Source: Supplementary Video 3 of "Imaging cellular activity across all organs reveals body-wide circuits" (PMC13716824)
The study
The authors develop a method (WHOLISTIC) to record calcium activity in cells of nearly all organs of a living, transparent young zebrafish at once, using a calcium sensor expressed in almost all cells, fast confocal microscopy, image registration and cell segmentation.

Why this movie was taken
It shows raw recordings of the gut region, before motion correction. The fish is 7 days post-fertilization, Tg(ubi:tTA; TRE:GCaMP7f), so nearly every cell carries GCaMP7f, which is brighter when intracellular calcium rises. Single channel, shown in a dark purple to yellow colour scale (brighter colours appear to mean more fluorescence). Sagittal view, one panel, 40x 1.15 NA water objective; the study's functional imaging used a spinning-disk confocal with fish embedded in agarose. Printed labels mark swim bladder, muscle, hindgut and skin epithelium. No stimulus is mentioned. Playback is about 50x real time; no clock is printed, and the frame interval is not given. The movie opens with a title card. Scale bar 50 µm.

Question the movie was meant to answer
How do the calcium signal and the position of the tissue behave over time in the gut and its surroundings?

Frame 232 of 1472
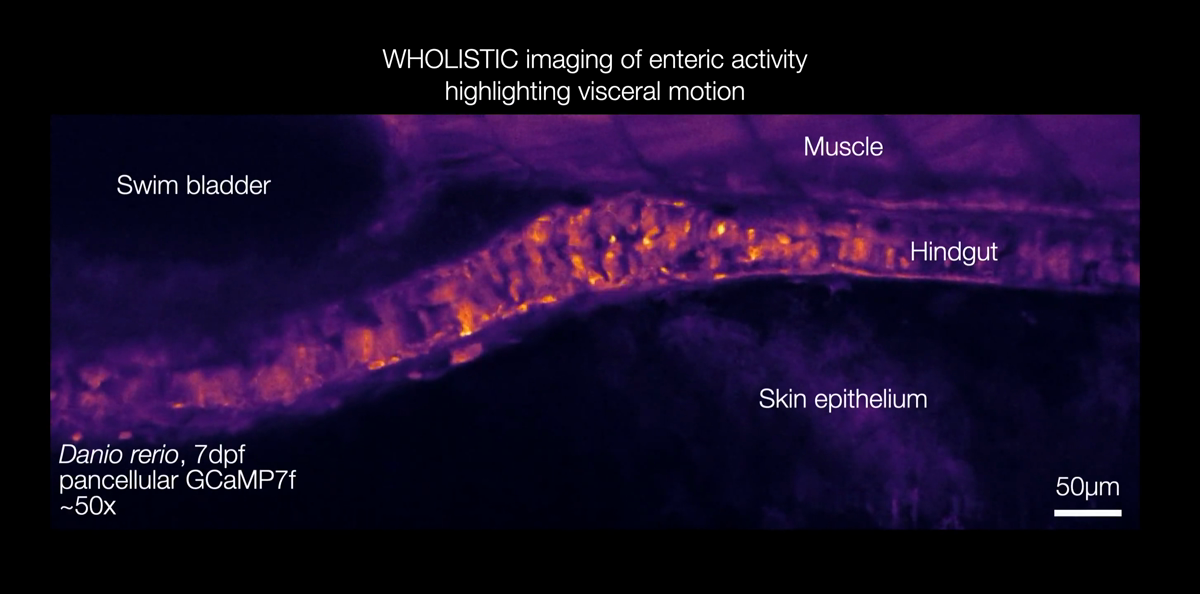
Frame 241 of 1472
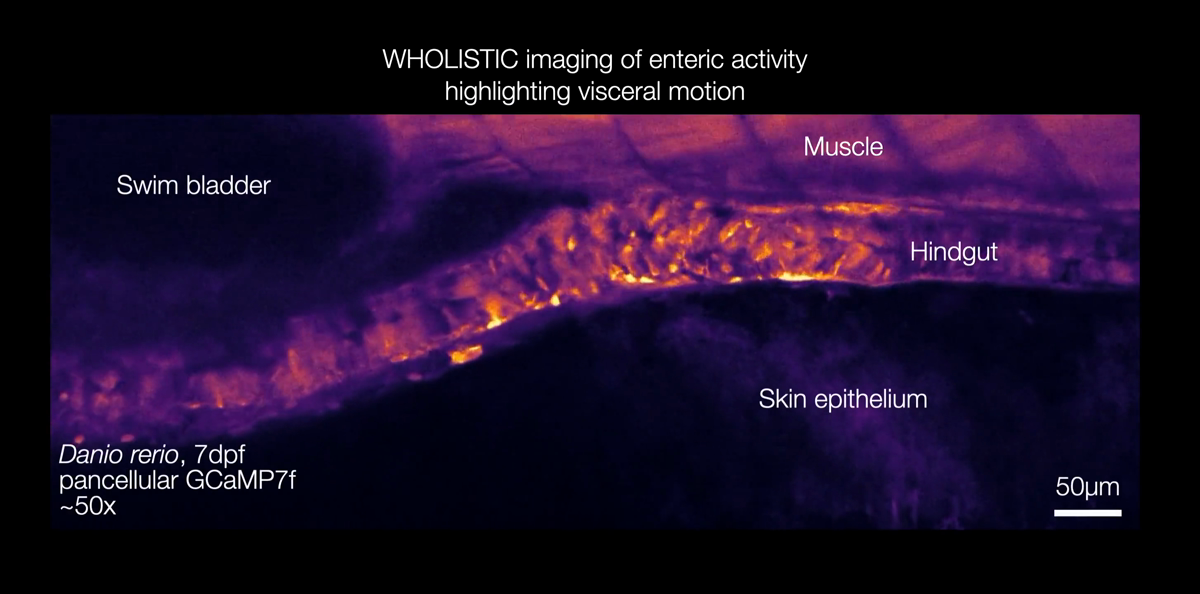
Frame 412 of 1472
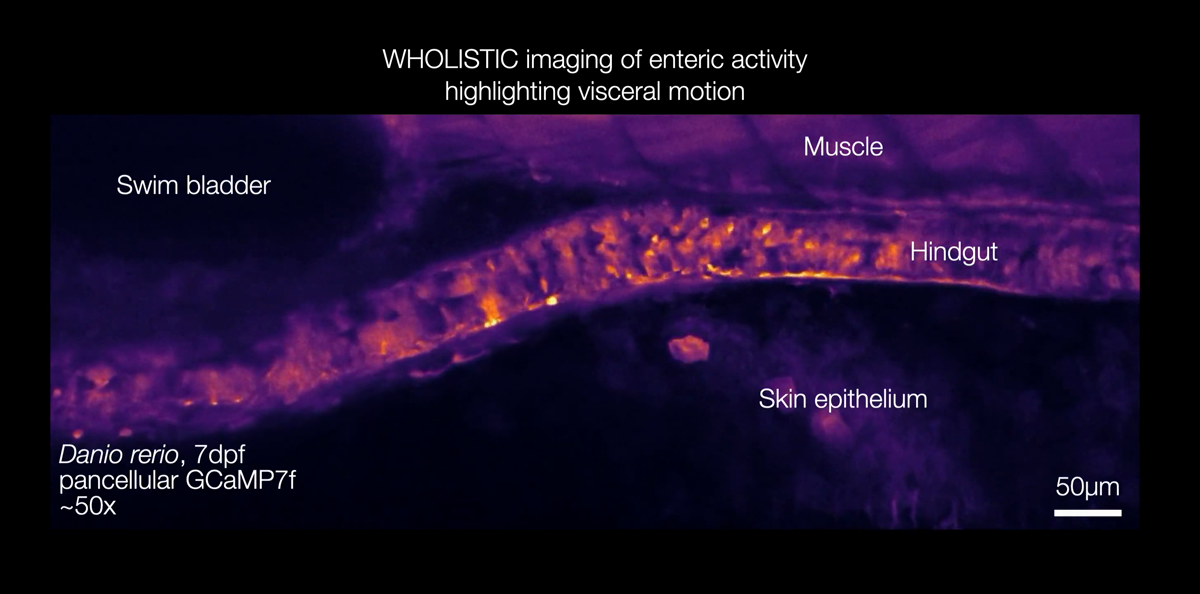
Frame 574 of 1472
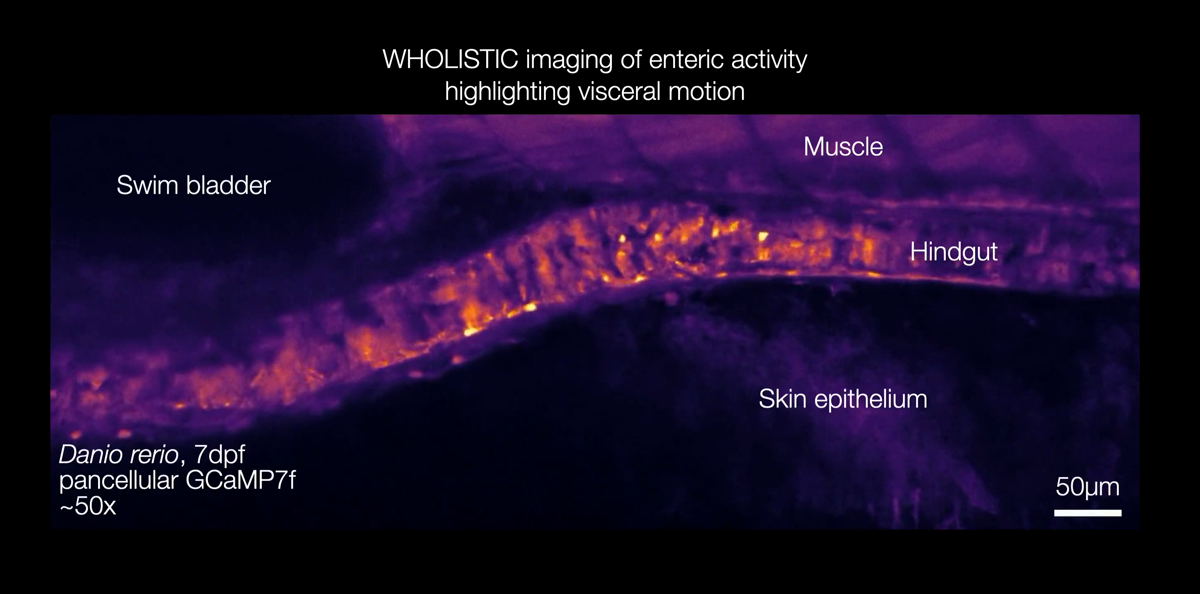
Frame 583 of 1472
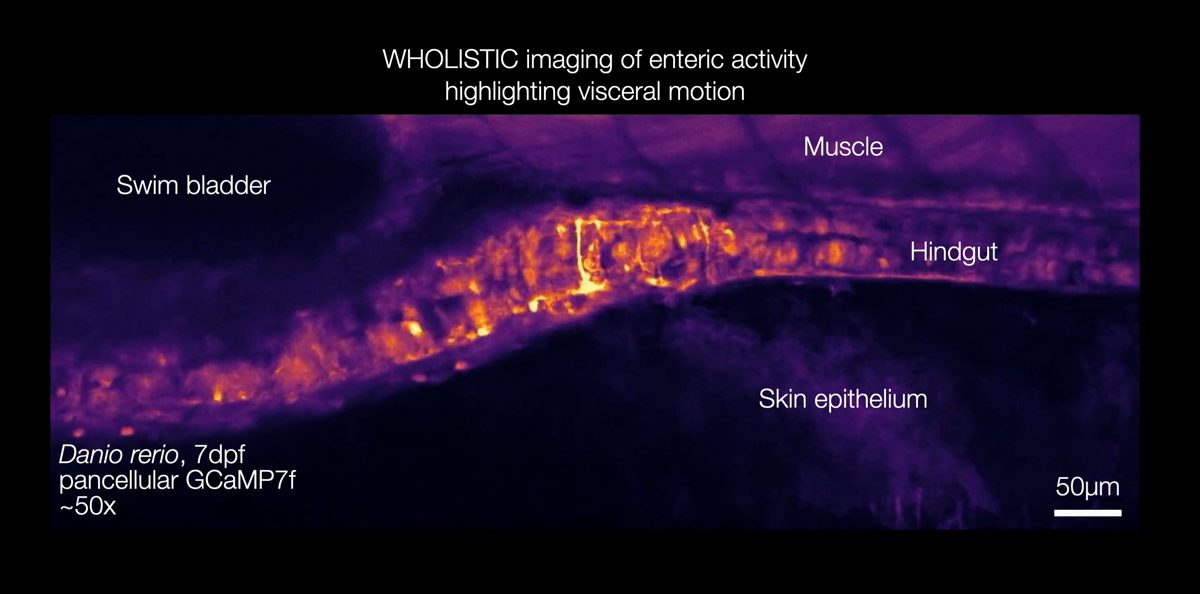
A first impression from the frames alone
A matched pair of patches on opposite gut walls lights at the start of several waves: possible cut ends of one muscle ring at a start zone. Seen: at 376, 728, 1275 and 1353, and more faintly at 232 and 650, a small patch lights on the upper wall and another on the lower wall at almost the same axial level. Both are absent or dim in resting frames such as 181, 706 and 1314. Each appearance is at or near the start of a wave, including the weak ones near 650 and 1280, when the gut barely moves. Established: larval circular muscle cells are ribbons wrapped around the tube, so an optical section could cut one ring at two opposite points. Inference: the pair may be one circumferential cell or ring recruited at a fixed early site, perhaps near a pacemaker zone. The notes describe wall patches but not this repeated pairing. Weak waves make focus shift less likely but do not exclude it.

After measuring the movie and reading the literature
Opposite gut walls flash together as waves pass
In one young zebrafish, two small spots on opposite walls of the hindgut brightened in all 18 calcium waves, together within the time resolution in 15 of them, but spots nearer the head brightened first, so the pair looks like a band that the wave passes and not the place where it starts.

What cannot be tested here comes first: one plane of one fish, without a muscle reporter or static red channel, cannot show whether the two patches join around the gut or what cells they are. A direct look for a joining band in the plane found none, and the two patches' amplitudes do not covary, even in waves with little movement.

The observation itself stands. After local motion correction both patches brighten in 18 of 18 waves. Onsets agree within one sample in 15 of 18; the other three are strong waves in which tracking fails. Their frame-to-frame changes correlate at 0.50, against 0.21 for the best shifted control, and 0.55 remains after removing neighbouring wall sites and mid-gut. Between waves they are uncorrelated (0.03), so the pairing belongs to the waves. In five weak waves they light while the gut has hardly moved, which makes focus shift or movement a poor explanation there.

The interpretation is half right at most. That the pair marks a start zone is contradicted: in low-motion waves a lower-wall spot nearer the head leads in 7 of 8 and an upper-wall site leads in 8 of 8; over all waves the lower spot leads in 14 of 18, and the lower patch leads the cross-strand site in 17 of 18. The pair is an early, prominent station on a tailward wave, and the headward spot is almost as bright at the same moment (71 against 75 and 95).

That the pair is a cut muscle ring is plausible but unproven. Circular muscle cells in this gut are ribbons wrapped around the tube (PMC8821699), opposite-wall correlation recurs at neighbouring positions, and strands running wall to wall appear near the next tailward position in the four strong waves viewed. Against it, the upper patch sits 15-19 um tailward of the perpendicular, the patches are elongated along the wall, and no join was seen. I favour several coupled circular cells (about 45%) over one cell (about 20%); two separate wall cells reached by one front remain at about 25%.

The source paper uses the movie to illustrate organ movement; its text, legends and supplements searched do not describe this pair or the wave order, but its figure images were not available. Tailward muscle calcium waves in this gut are published. What is left as new is small: repeatable opposite-wall points, seen even in weak waves.

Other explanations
1. Two separate cells, one on each wall (longitudinal muscle or interstitial cells of Cajal), reached together by the same front (about 25%). For: axial offset, elongation along the wall, independent amplitudes, no joining band. Against: wall-to-wall strands at the next station. No cell-type marker.
2. Focus shift or movement carrying bright cells into the plane (about 4%). Against: 5 weak waves with displacement of 1.4 px or less per sample up to onset and unchanged surrounding texture. For: 3 of 18 strong waves are too poorly tracked to judge and there is no calcium-insensitive channel of this fish.
3. Fixed start or pacemaker zone at the pair (about 3%). Against: headward sites lead in 7 of 8 (lower) and 8 of 8 (upper) low-motion waves. The true origin may be further headward or out of plane.
4. Enteric neurons or processes (about 3%): untested; compact wall patches ahead of contraction do not exclude them.

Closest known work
PMC8821699 (Sci Rep 2022; opened): calcium imaging of circular smooth muscle in zebrafish larval gut. Same: tailward calcium waves, recurrence (175 +/- 105 s for strong events), ribbon-shaped circular cells wrapped around the gut, regular caudal movements of about 1-1.7 per minute. Different: GCaMP3, z-projections every 6 s; weak regular movements had weak or no muscle calcium; the passages read do not describe matched opposite-wall points. Left as new: in one plane, repeatable opposite-wall points that light with the wave, including weak ones, in one fish.
PMC5319669 (chicken embryo) and PMC11458798 (mouse embryo): abstracts only, not opened; muscle ring formation and gap-junction-dependent calcium waves.

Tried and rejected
- Start zone at the pair: rejected, 7 of 8 and 8 of 8 low-motion waves start headward; 14 of 18 overall.
- Band joining U and L: none found.
- Amplitude covariance: none, in 18 waves or in the 8 low-motion ones, so movement is not the excuse.
- Faster around than along: only 6 of 8 against x=485, 7 of 8 against x=605; not claimed.
- The 8 low-motion waves were chosen by eye from the traces, before the order test.
- Pairing at x=470 upper with x=485 lower: timing too noisy (14 measurable waves, SD 5.3 frames); pairing at x=605 also loose (SD 4.2 frames).
- First tracker hit its search limits and was replaced; automatic edge finding failed, gut axis hand-set at 17-22 degrees.
- Seconds: the main movie shows only a 6-frame beat, compatible with a native frame every 2 or 6 video frames, so no speeds or periods in seconds are claimed.
- Video 1 opposite-wall test: ambiguous, not used. One script failed on syntax and was rerun.

